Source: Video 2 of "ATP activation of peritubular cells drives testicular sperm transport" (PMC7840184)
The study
The authors examine how the smooth muscle-like peritubular cells (TPCs), a single flat layer lining the wall of mouse seminiferous tubules, respond to extracellular ATP, using cultured cells, acute tubule slices, isolated whole tubules and living mice.

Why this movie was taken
It comes from the acute slice experiments, in which calcium and tubule position are recorded almost simultaneously. A 250 µm seminiferous tubule section from adult mouse testis, bulk-loaded with the calcium dye fura-2, receives ATP (100 µM, 10 s). Each 1 Hz cycle captures two fluorescence images (340 and 380 nm excitation) and one reflected-light 'brightfield' image. The two views are shown one after the other, not side by side: first the f340/f380 ratio in rainbow colours (blue, low calcium; red, high calcium), then the grey brightfield view of the same field. Fura-2 is not cell-type specific. Scale bar 50 µm; the brightfield part is labelled replay speed 12.1x. The time of ATP application within the file is not stated.

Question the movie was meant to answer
Does brief ATP exposure change calcium in the tubule, and if so where and when, and does the tubule's position or shape change?

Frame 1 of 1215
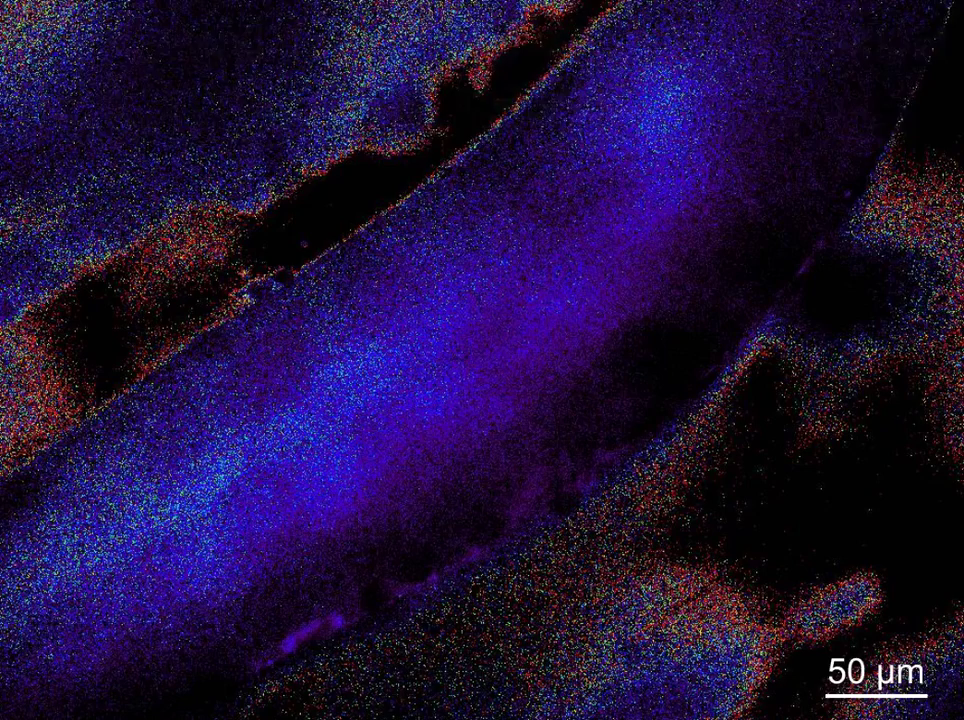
The seminiferous tubule appears to be at rest: its fura-2 ratio is low along the whole visible segment, consistent with cells that pump calcium out of the cytosol or into the ER and keep their calcium channels mostly closed. Inside the tubule, Sertoli cells support germ cells developing toward a central lumen. Around it lies a thin wall of basement membrane and a single sheet of flat peritubular cells (TPCs), which contain smooth-muscle actin and myosin. Sperm released into the lumen cannot yet swim effectively, so fluid flow and contraction of this wall are thought to move them toward the rete testis.

ATP can raise calcium through P2X channels, which admit it, or P2Y receptors, which release it from stores through IP3. In smooth muscle, calcium–calmodulin then activates myosin light-chain kinase; the experiment asks whether a brief pulse produces both the calcium signal and movement here.

Thin, elongated low-ratio profiles along one tubule edge are probably wall cells, though fura-2 labels any loaded cell. The gentle ratio differences across the interior need not be calcium differences, and the speckled high values outside the tubule probably reflect dim dye rather than active interstitial cells. One frame cannot exclude spontaneous activity.

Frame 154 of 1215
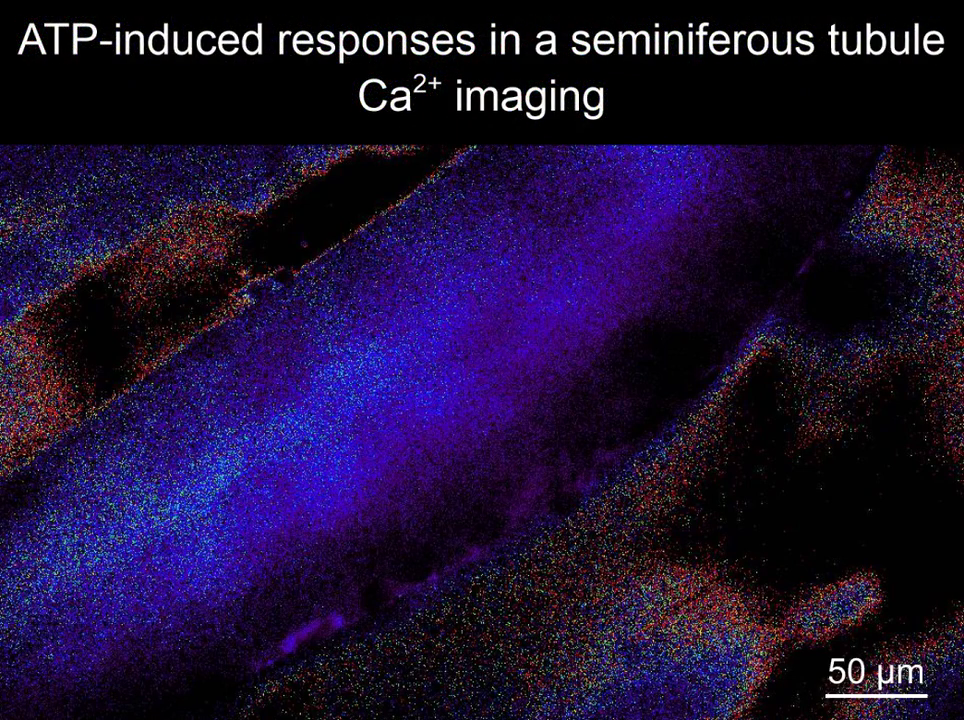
The tubule's resting state is simply being displayed here: every fine detail of the fura-2 signal repeats, so this is one recorded image held under the title. The thin wall cells along its edge and the interior epithelium therefore show their low ratio at a single moment only. The stretch cannot reveal whether the wall cells make spontaneous transients, which the first frame also left open. The title covers part of the tubule, so only the visible stretch can be judged.

The unchanged picture does not show that the cells are insensitive to ATP, because no recorded time passes. Resting cells would probably be balancing small calcium leaks with pumps in the plasma membrane and ER, leaving stores filled for release. This image gives a reference for later changes, but says little about contractile tone, since a single view of the wall could be of a relaxed wall or one holding constant tension.

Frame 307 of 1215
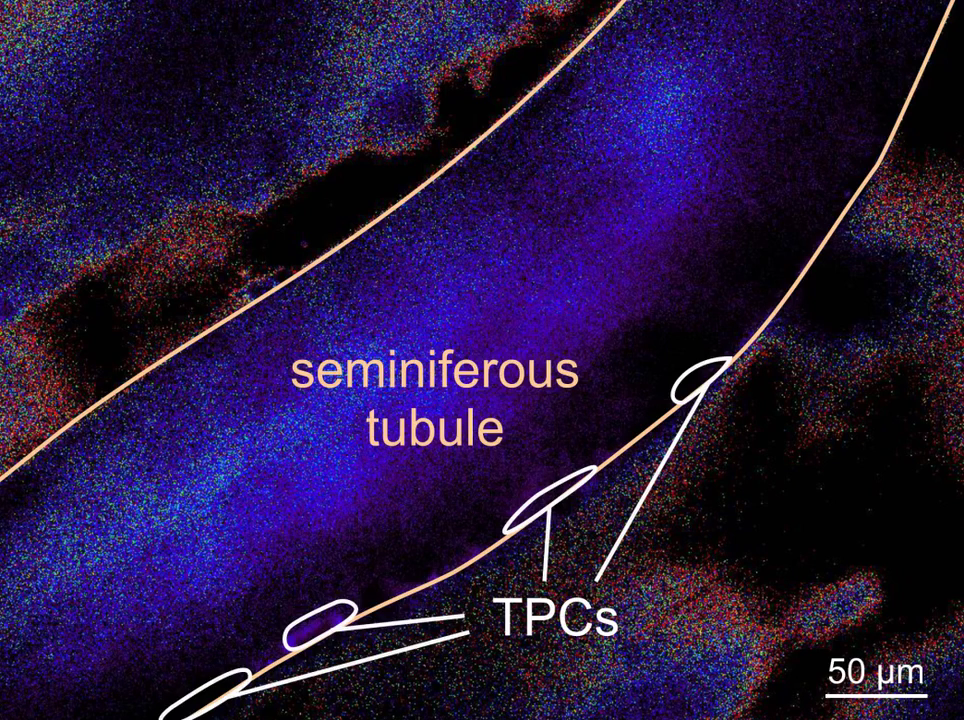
The tubule still shows no calcium response or movement. The labels, though, identify four slender profiles on its outer edge as TPCs, supporting the earlier guess that these are wall cells. The stretch previously covered by the title also has a low ratio. The fine signal pattern does not vary, so this is still one recorded image held for labelling, and it cannot test for spontaneous transients.

The TPCs' position matters for what follows. Seen edge-on, these flat cells form the tubule's outer cover, so ATP in the bath should reach them before most of the epithelium behind them, although cut ends of a slice could also let it in. If they carry functional ATP receptors, calcium should rise first in these profiles. A rise beginning deeper inside would instead point to Sertoli or germ cells, which fura-2 can also load.

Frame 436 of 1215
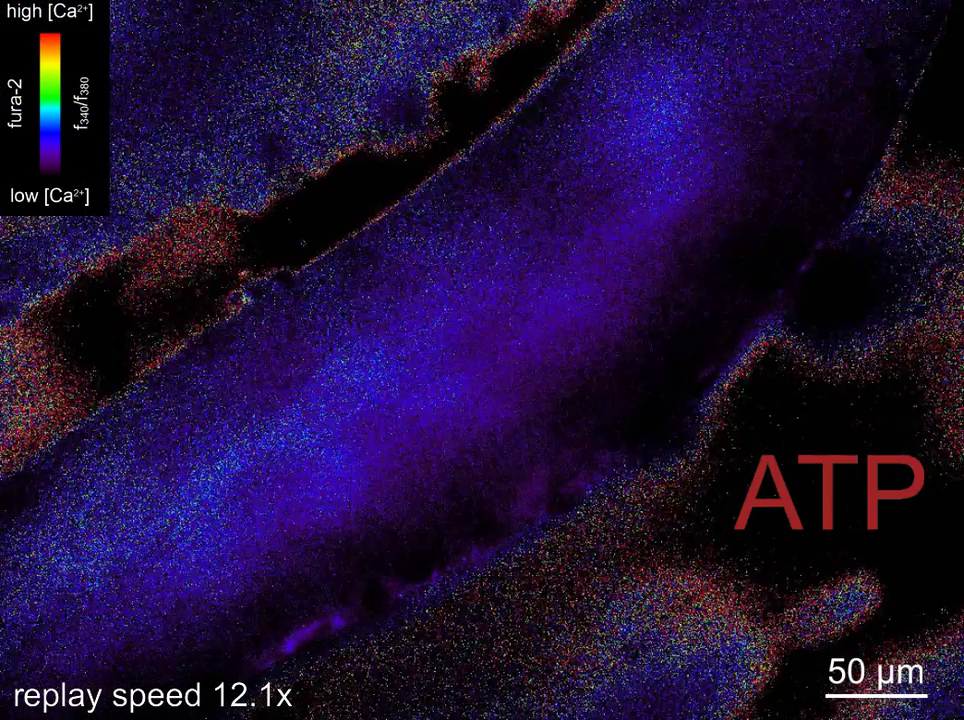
The wall cells have now been given ATP, but they have not yet clearly answered it. With the outlines gone, the TPCs show as thin profiles along the tubule edge, still at a low fura-2 ratio. The most distinct one was already this bright before the ATP label appeared, so its signal is not evidence of a response. The epithelium behind also stays low, and the tubule does not visibly move.

The label probably marks when ATP delivery starts, and the nucleotide must still reach the wall. P2X entry could follow within moments of binding, while P2Y signalling needs the added steps of G protein, phospholipase C and IP3 before stores open, so a short silence cannot distinguish the two routes.

The speckled margin outside the wall shifted before the label appeared; in such dim tissue this is probably ratio noise, not interstitial calcium. The replay is evidently running now, but the pre-ATP stretch is too short to rule out spontaneous transients.

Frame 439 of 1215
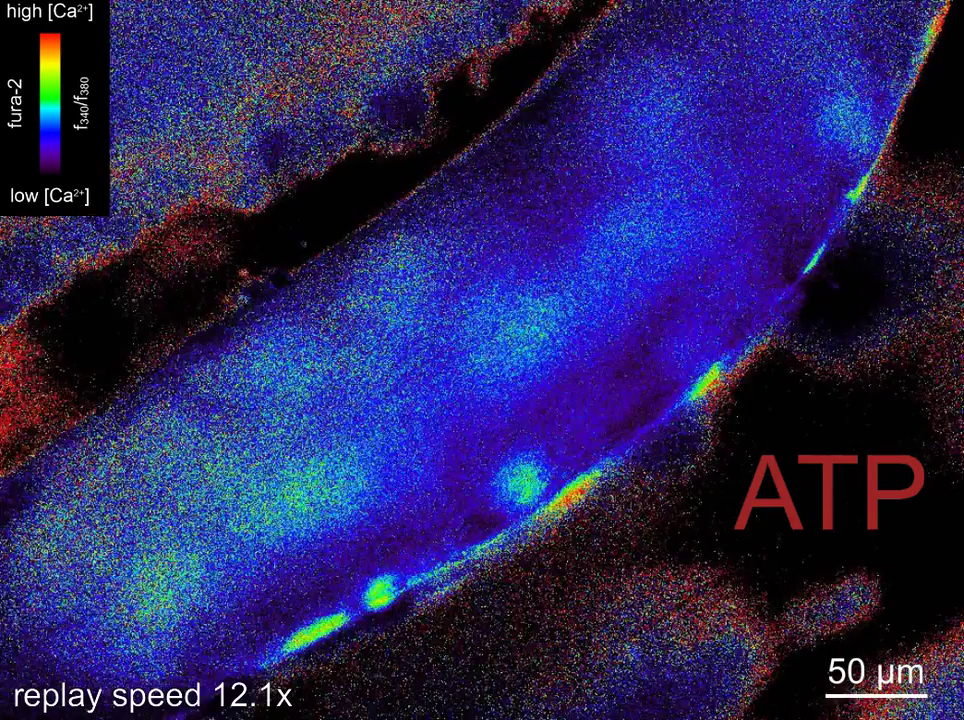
The TPCs answer ATP with a fast, strong calcium rise. Slender profiles along one tubule edge, including the one that was faint at rest, jump to mid or high fura-2 ratios almost together, and thin stretches between them rise less. These thicker spots are probably cell bodies seen edge-on. Such near-synchrony suggests that each cell senses ATP directly, though the roughly one-second sampling could hide a fast spread from cell to cell. Either P2X entry or P2Y-driven store release is fast enough; other work finds both receptor types in mouse TPCs (PMC9037061).

The interior rises in the same step, as a set of blurred patches that are weaker than the wall, and as several sharper rounded profiles just inside it, of which the one nearest the wall is about as strong as the TPCs. These may be Sertoli or germ cells, but the blurred patches could also be out-of-focus TPCs wrapping the tubule above or below. Which compartment rose first is unresolved. The opposite edge shows no comparable cells, perhaps because of focus, loading or ATP access. The neighbouring tubule begins a smaller rise too. The labelled wall has shifted by no more than about a micrometre, so calcium is already high before any large displacement.

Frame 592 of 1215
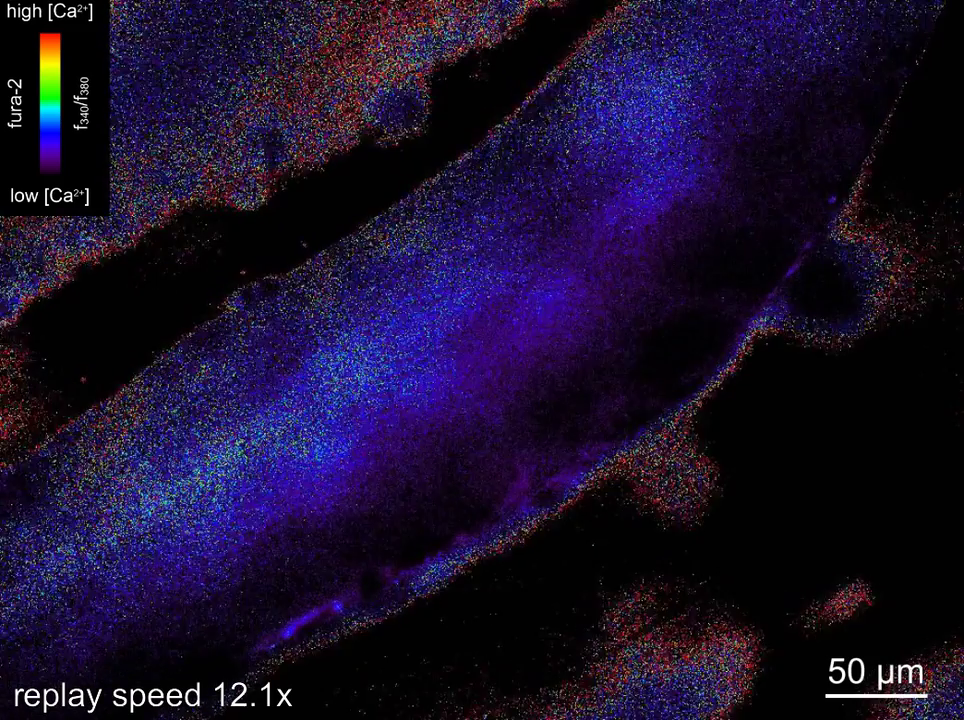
The TPCs' calcium signal is transient, and the wall contracts behind it, then begins to relax. The wall profiles were near their highest fura-2 ratio while ATP was labelled. Movement grew during that plateau: the labelled stretch had gone about 5 µm inward before the label left, and reached roughly 12 µm. Two of the strongest responders, first about 145 µm apart, drew to about 120 µm, while the wall farther along did not shorten. Such uneven shortening along the wall is hard to explain by drift or a rigid push, and fits calcium–calmodulin activating myosin light-chain kinase in TPCs.

Calcium fell after the label went and was almost at baseline when displacement peaked. By the end about half of that displacement had recovered, so relaxation lags calcium; it must also await myosin dephosphorylation and recoil. The rounded profiles faded with the wall, leaving their identity open.

The neighbouring tubule, which hardly moved, and one end of this tubule raised their ratio later and cleared it later. The delay argues against scattered light from the bright TPCs alone; ATP probably reached them later, or other cells responded more slowly. No second wave followed.

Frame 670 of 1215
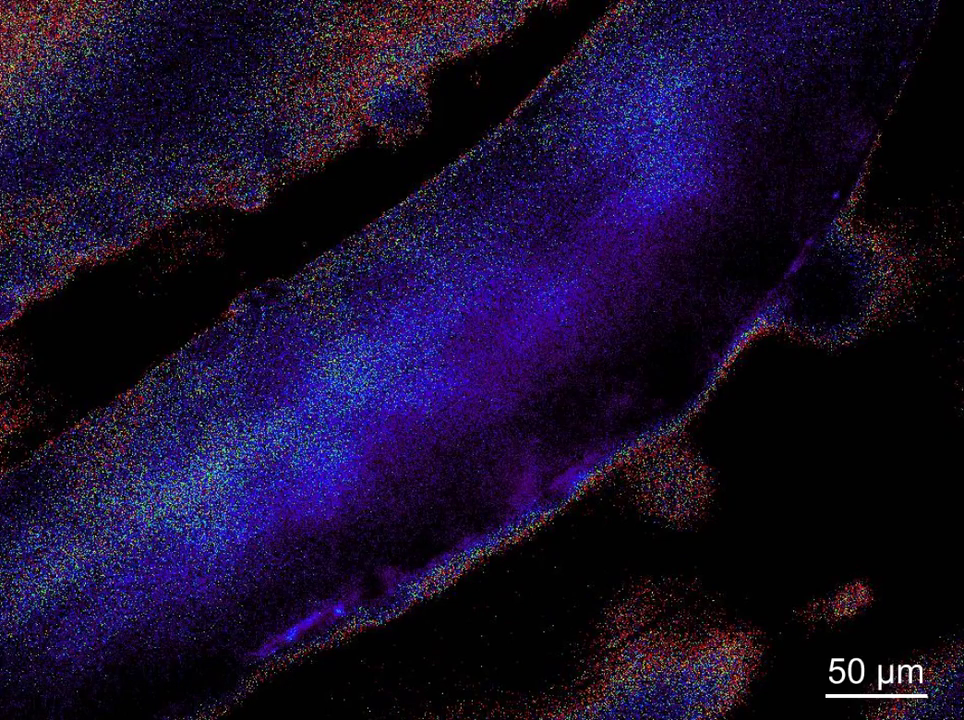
The TPCs remain in their post-ATP resting state. Their profiles along the wall keep a low fura-2 ratio and no second calcium wave appears, so the brief pulse did not set off visible oscillations here. A damaged, leaky cell would be expected to keep a raised ratio, so these TPCs probably closed their calcium entry or release routes and are holding cytosolic calcium low with ER and plasma-membrane pumps. Whether their stores have refilled is untested, because no second stimulus is given.

The interior epithelium also stays low, and the flicker in the neighbouring tubule is noise from dim dye. The wall's contour looks slightly different, more indented between two of the outer bulges, but this appears around when the labels fade. With no accompanying calcium rise, it is not good evidence of a new contraction; residual relaxation, drift or an edit are all possible. The last stretch is probably a held image, so it adds little about later quiescence.

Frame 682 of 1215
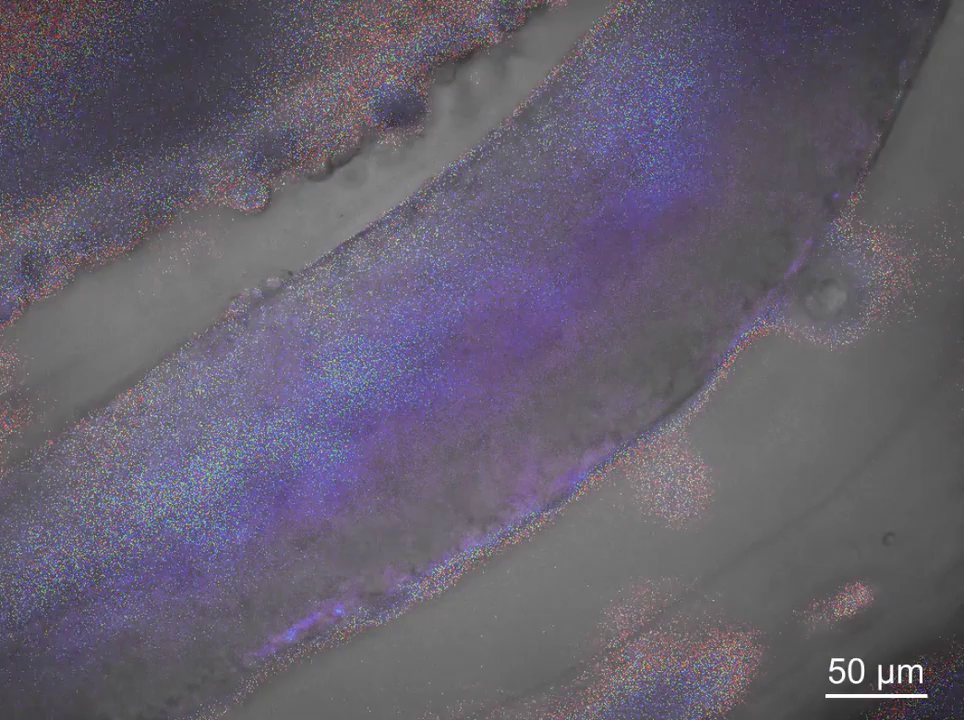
The tubule does nothing new here: the movie is dissolving from the calcium view into the brightfield replay, so the fading fura-2 signal does not mean that calcium is falling further.

The overlap does help place the earlier signals. The slender TPC profiles lie along the tissue boundary seen in brightfield, supporting their position in the outer wall. The opposite edge is also a continuous boundary, with small rounded bodies on it, so its lack of distinct responding profiles cannot be put down to a missing wall; focus, dye loading or ATP access remain possible. Several speckled high-ratio patches beyond the tubule overlie areas with little visible structure, which strengthens the view that they are dim-signal noise rather than active interstitial cells.

Brightfield will follow wall movement independently of the dye. If this replay starts before ATP, the close match of contours would suggest that the wall largely recovered its shape, but the blended views may come from different times.

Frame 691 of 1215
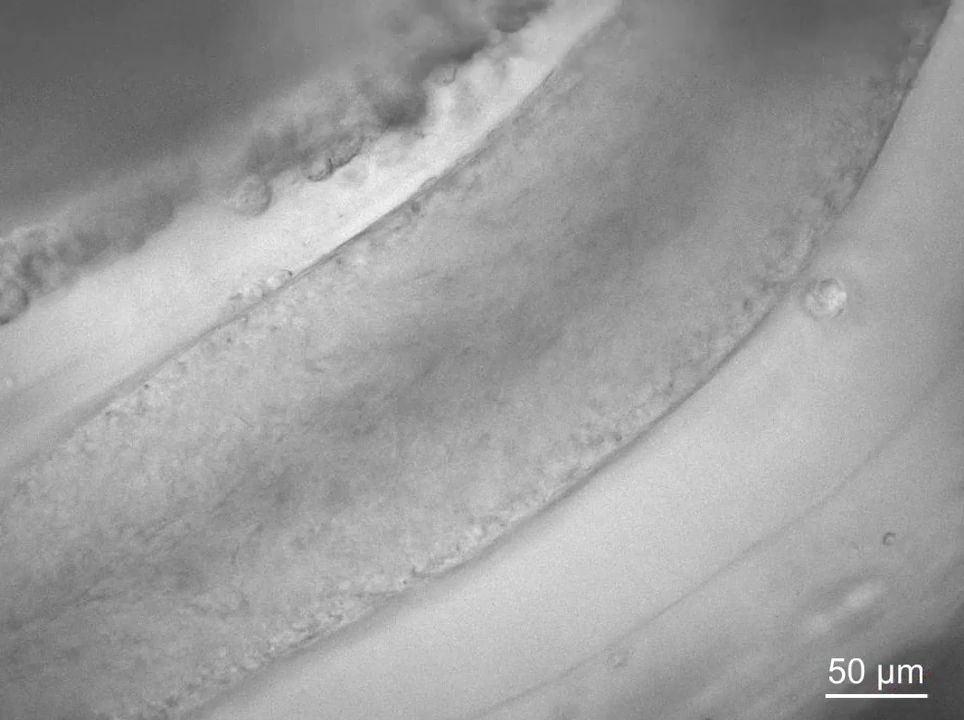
The tubule is at rest in this brightfield view: both walls hold their position while the last fura-2 signal dissolves, so nothing here reports a calcium change. Without the dye, the wall is a smooth, continuous line on both sides, as expected for flat TPCs stretched over basement membrane. Just inside it lies a granular band of small rounded cells, probably spermatogonia, early spermatocytes and Sertoli cell bases. The rounded profiles that brightened after ATP lay at about this depth, which makes an epithelial origin plausible but does not identify them. The darker, finely streaked core may contain elongated spermatids or sperm tails near the lumen.

The outer bulges that I used to judge the wall's indentation are not wall: one surrounds a rounded body outside the tubule, and the other has no matching structure, so that contour change should be discounted. If this is the pre-ATP state, the smooth edge is the baseline against which contraction can be judged.

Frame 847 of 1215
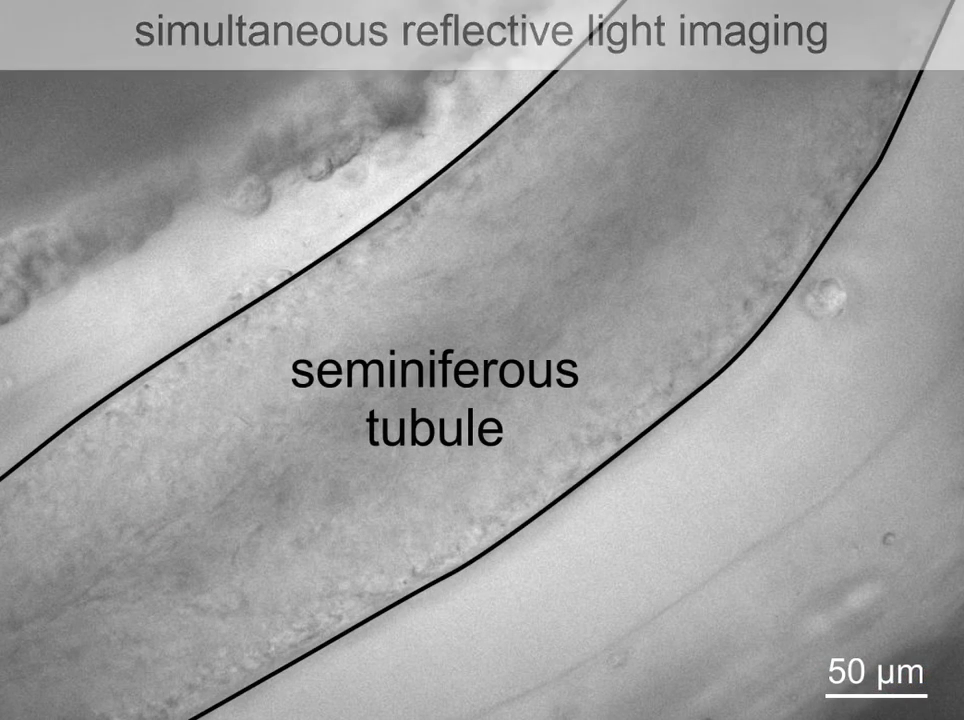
The tubule shows no contraction or shape change here: both walls, the granular epithelium and the streaked core keep their positions while the labels appear. As in the calcium part, this is probably a held image, so it cannot show whether the wall was making small spontaneous movements.

The added outline treats both edges as tubule wall, supporting the earlier reading. By the scale bar the tubule is roughly 160 µm across, most of it epithelium and lumen, enclosed by a TPC sheet that is usually only a few micrometres thick. Such a thin layer can deform the tubule because its cells surround it, so shortening together would squeeze the contents. The line hides the wall itself, and its slight bends should not be read as local contraction.

The title says the two views were recorded together, so later displacement can be related to the earlier calcium rise, within the roughly one-second sampling.

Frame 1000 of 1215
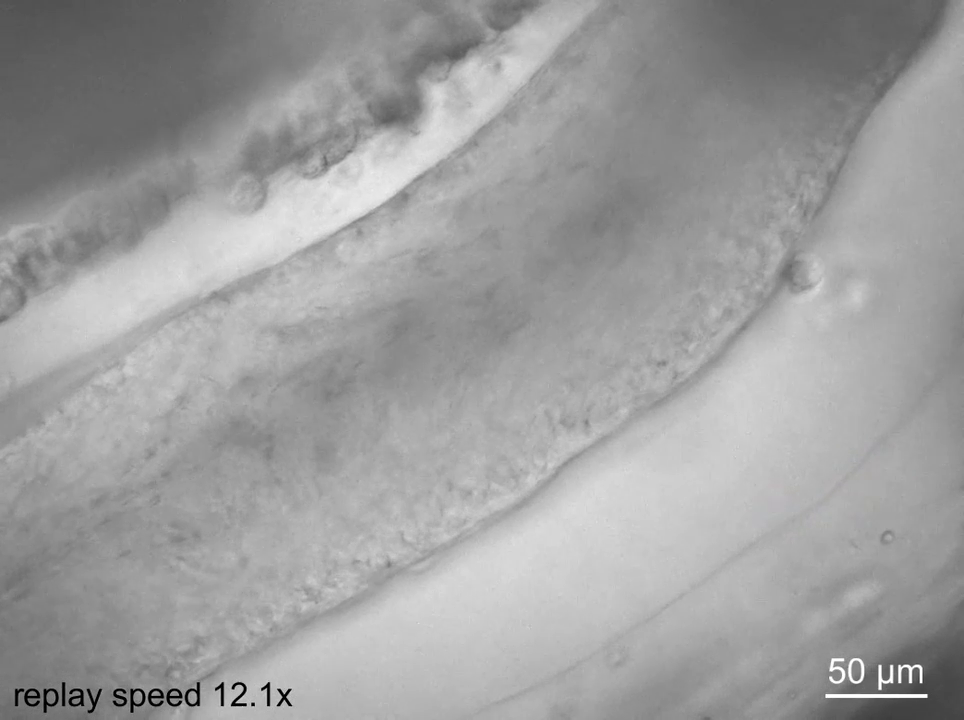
The tubule moves after ATP, independently of the dye, which strengthens the case for contraction. Both walls are still during the short live stretch before the label, so the smooth contour was indeed the baseline. They stay still when the label appears, bend while it is still on, and shift further after it goes. This movement starts about as long after the label as the calcium rise did in the other view, so at this sampling the two onsets cannot be separated; what clearly comes later is the large displacement, as expected if calcium–calmodulin must first activate myosin light-chain kinase.

Part of the responding wall first bulges out by 1–2 µm, then most of it moves inward, by about 5–13 µm depending on the place. Tissue landmarks just inside its central stretch draw together by roughly 8%, so the wall shortens as well as moves. The opposite wall shifts outward in the same direction by about 7–17 µm, leaving the tubule barely narrower. Much of the movement is therefore bending or sideways displacement, perhaps pulled by contraction beyond the field. Wall and epithelium also change focus, suggesting movement in depth. The neighbouring tubule moves only about 2 µm, arguing against stage drift. A push from the ATP flow alone is less likely: in a sister recording of another tubule, a 1 µM pulse shifted the walls by only about 1 µm.

